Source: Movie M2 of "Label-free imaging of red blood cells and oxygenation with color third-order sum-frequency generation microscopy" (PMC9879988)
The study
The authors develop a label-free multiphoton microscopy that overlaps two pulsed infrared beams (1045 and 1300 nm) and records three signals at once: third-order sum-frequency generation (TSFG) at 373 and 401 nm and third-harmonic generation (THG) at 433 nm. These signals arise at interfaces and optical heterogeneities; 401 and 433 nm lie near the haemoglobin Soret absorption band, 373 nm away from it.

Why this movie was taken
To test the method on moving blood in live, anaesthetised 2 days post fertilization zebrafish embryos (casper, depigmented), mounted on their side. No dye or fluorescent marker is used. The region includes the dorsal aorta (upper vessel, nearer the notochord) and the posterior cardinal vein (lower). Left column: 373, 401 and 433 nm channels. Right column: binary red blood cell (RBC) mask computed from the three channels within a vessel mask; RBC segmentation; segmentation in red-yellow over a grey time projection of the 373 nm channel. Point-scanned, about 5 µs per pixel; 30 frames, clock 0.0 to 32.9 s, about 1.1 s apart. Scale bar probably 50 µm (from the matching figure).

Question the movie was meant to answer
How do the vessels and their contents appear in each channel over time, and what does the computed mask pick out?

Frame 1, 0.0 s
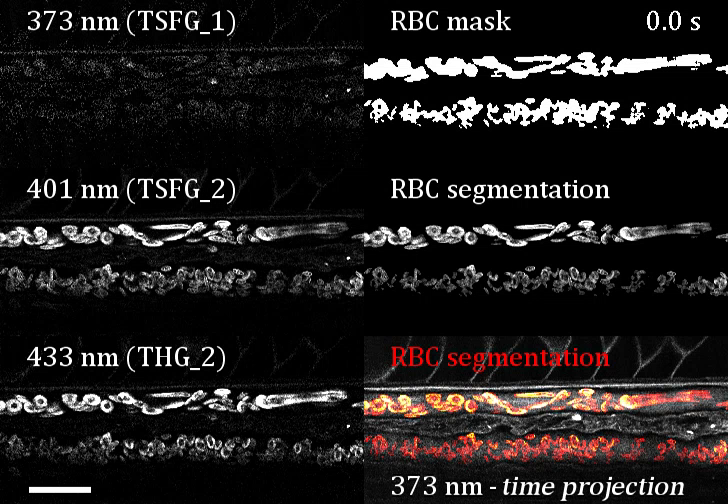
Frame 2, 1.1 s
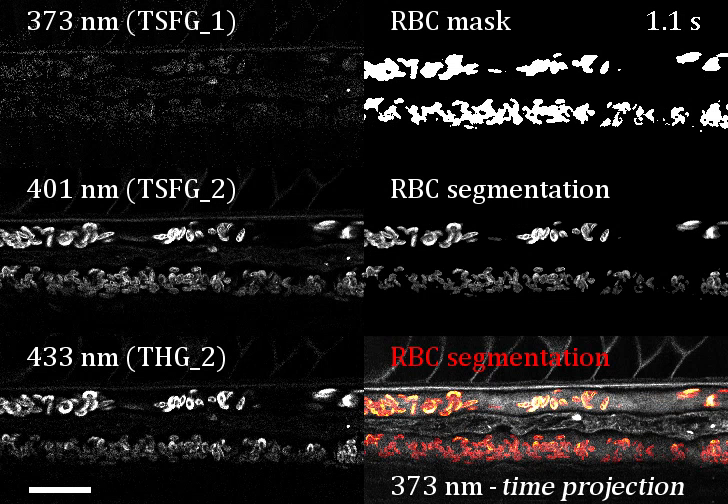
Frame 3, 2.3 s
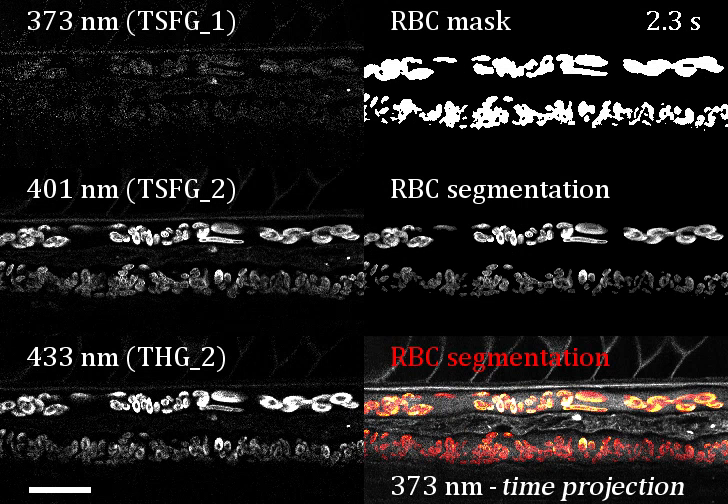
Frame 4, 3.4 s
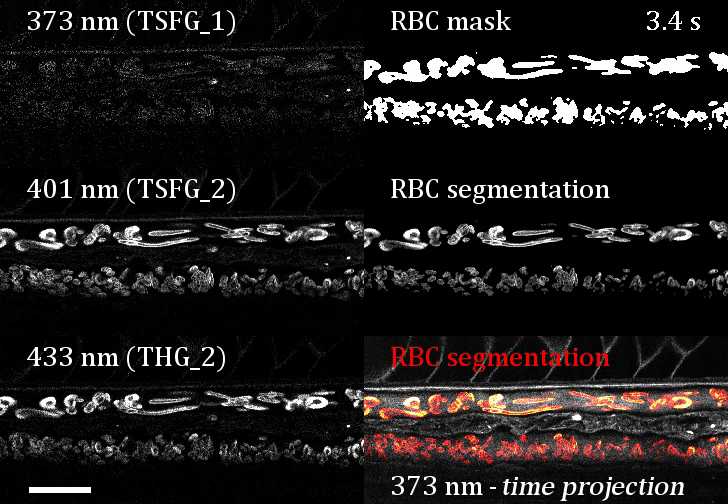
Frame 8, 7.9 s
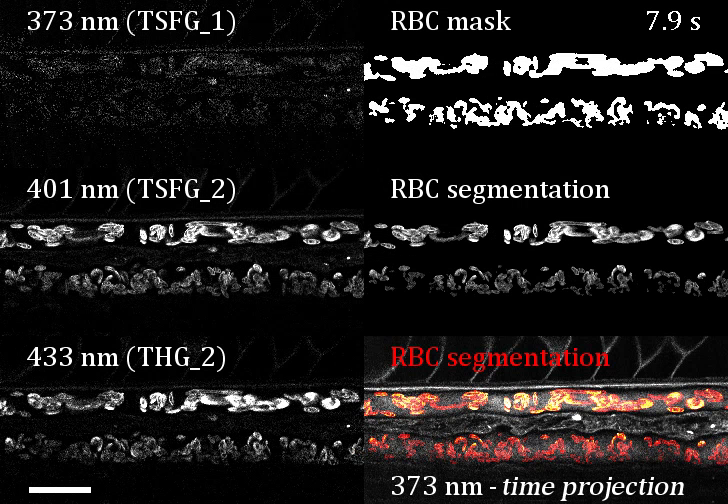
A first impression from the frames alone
Too few narrowed cells for the published aortic peak speed. Seen: in nearly every frame aortic cells are compact rings or are elongated; very narrow upright cells are uncommon (mainly frames 8, 15, 17, 22, 23, 26). Inference: if the beam steps with the flow at the estimated 0.26 mm/s, a 12 µm cell moving at 1.5 mm/s would be recorded only about 2 to 3 µm long, and fast phases carry many cells past the beam. Peaks of 1.5 to 2.5 mm/s, reported elsewhere at this age (PMC1955438), should therefore leave frequent slivers. Their scarcity suggests either flow mostly between standstill and about twice the beam's pace, as with anaesthesia, mounting or weakened cardiac output, or an underestimated beam pace because active scanning takes less than the whole frame interval. The two give very different physiological readings.

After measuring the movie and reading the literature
Few squeezed aortic cells: scan speed undecided
Few blood cells in the fish aorta look squeezed thin in this movie, which could mean slow blood under anaesthesia or simply a faster-moving laser than the first reader assumed; the paper's scan table favours the faster laser, but the movie itself cannot decide.

The observation holds for this one embryo. Of 425 segmented aortic objects, none was recorded under 3 µm, 5.6% were distinctly upright and 43% were wider than 15 µm. The same measurement in the vein found 19% of 315 upright, so scarcity in the aorta is not a failure to detect. A few narrow groups were missed by the first reader (frames 2, 3, 18).

The reader's conditional argument is also right. In rendered aortas put through the same segmentation, a 0.26 mm/s beam with a 1.5 mm/s peak leaves 36% upright cells. Pace and published speed cannot both be right. Which one gives way is the question.

The paper's settings point to the pace. Methods put the flow along the slow axis, and Table T1 lists 168x890 pixels of 0.8 µm at 0.85 Hz for this view, while the movie displays 364 columns. Read literally, the beam advanced at about 0.6 mm/s. A 1.5 mm/s peak then gives 4-7% upright objects in most runs and a 5th percentile of 5.6-6.5 µm, close to the 5.6% and 6.5 µm measured. About 1.5 mm/s is what tricaine would be expected to leave: the embryos had about 0.61 mM, and 0.5 mM lowered peak speed from 2.5 to 1.5 mm/s in an earlier study.

The movie alone does not confirm this. I first read the 97-119 µm gaps between stretched zones as systole at the faster pace. Simulation removed that argument: a slow beam with a weak 0.6 mm/s peak gives 14 gaps of that length, as in the movie, whereas the faster beam gives only 1-5, and too few long cells. At the slow pace these gaps match one ordinary heartbeat. Against the slow pace, the real aorta lacks the strong 113 µm repetition that it predicts. No tested model reproduces all statistics, and I could not extract a heartbeat.

Slivers are recordable with this method: in M5, a different embryo scanned at about 0.056 mm/s, the whole aorta is upright slivers. Loss of a normal 2.5 mm/s phase to short dwell is therefore unlikely.

I put the faster beam at about 60%, because it needs only the printed table to be right, and weak flow at the slower beam at about 30%. Both are ordinary: the law for cell length under a moving scan is published, tricaine's effect on aortic flow is published, and the source paper itself links elongated cells to pulsed flow and constant scanning. Cause, blood speed and heart rate remain untested here.

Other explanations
1. Pace near 0.26 mm/s and aortic peak only about 0.5-0.7 mm/s, from anaesthesia or mounting. About 30%. For: best match to widths and gap counts in simulation; at this pace the 97-119 µm gaps last 0.37-0.46 s, which equals one beat at 141 bpm (22 °C, 2 dpf, no anaesthetic, PMC2291041), so no slow heart is needed. Against: needs T1's 890 columns to be wrong, and a peak lower than the published one at a slightly lower tricaine dose; real autocorrelation lacks the strong 140 px peak.

2. Normal peak of about 2.5 mm/s with slivers lost to short dwell or filtering. About 3%. Against: M5 shows slivers at a similar dwell, raw channels are unmasked, and narrow columns are only slightly dimmer (197 vs 227).

3. Pace near 0.95 mm/s, with peaks above 2 mm/s. About 7%. Allowed by dwell; simulated gaps of 115-150 px were 0 vs 14 real for the one setting tried.

Reversed diastolic flow at the slow pace: simulated twice, fits worse (15% of objects wider than 15 µm or fewer vs 43%).

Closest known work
Nearest: PMC1955438 (opened). Same: laser scanning of the 48 hpf dorsal aorta, elongated versus compressed cells read as the heartbeat; peak 2.5 mm/s, 1.5 mm/s in 500 µM tricaine. Differs: fixed scan line, no co-moving beam.

PMC6610068 (opened). Same: equation for recorded cell size when scan and flow move together or oppositely. Differs: line scans in mouse brain.

PMC2291041 (opened). 2 dpf heart rate and its fall with MS222; no scan distortion in the passages read.

PMC9598615 (abstract only): aortic flow by video.

Left as new: only the application to this movie, with no resolved speed.

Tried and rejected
- Gap length between stretched zones as proof of the faster beam: withdrawn; the slow-beam simulation gives the same gaps.
- My first one-dimensional model predicted 6% of cells above 15 µm at 0.605 mm/s and 1.5 mm/s against 43% seen; rendering and segmenting raises this to 15-33% for the 1.5 mm/s runs, still short.
- Heart period from frame-to-frame phase: p = 0.11.
- Beat length from autocorrelation: only the 70-90 px dip is beyond shuffles (0 of 1000); bumps at 130-150 and 290-320 px are not (p = 0.36, 0.63).
- Narrow-zone spacing: 199-728 px depending on threshold.
- Scan axes swapped: rejected by Methods and near-absent tilt.
- Background noise correlation for the fast axis: ambiguous.
- M5 sliver width: near one pixel, no speed derived.

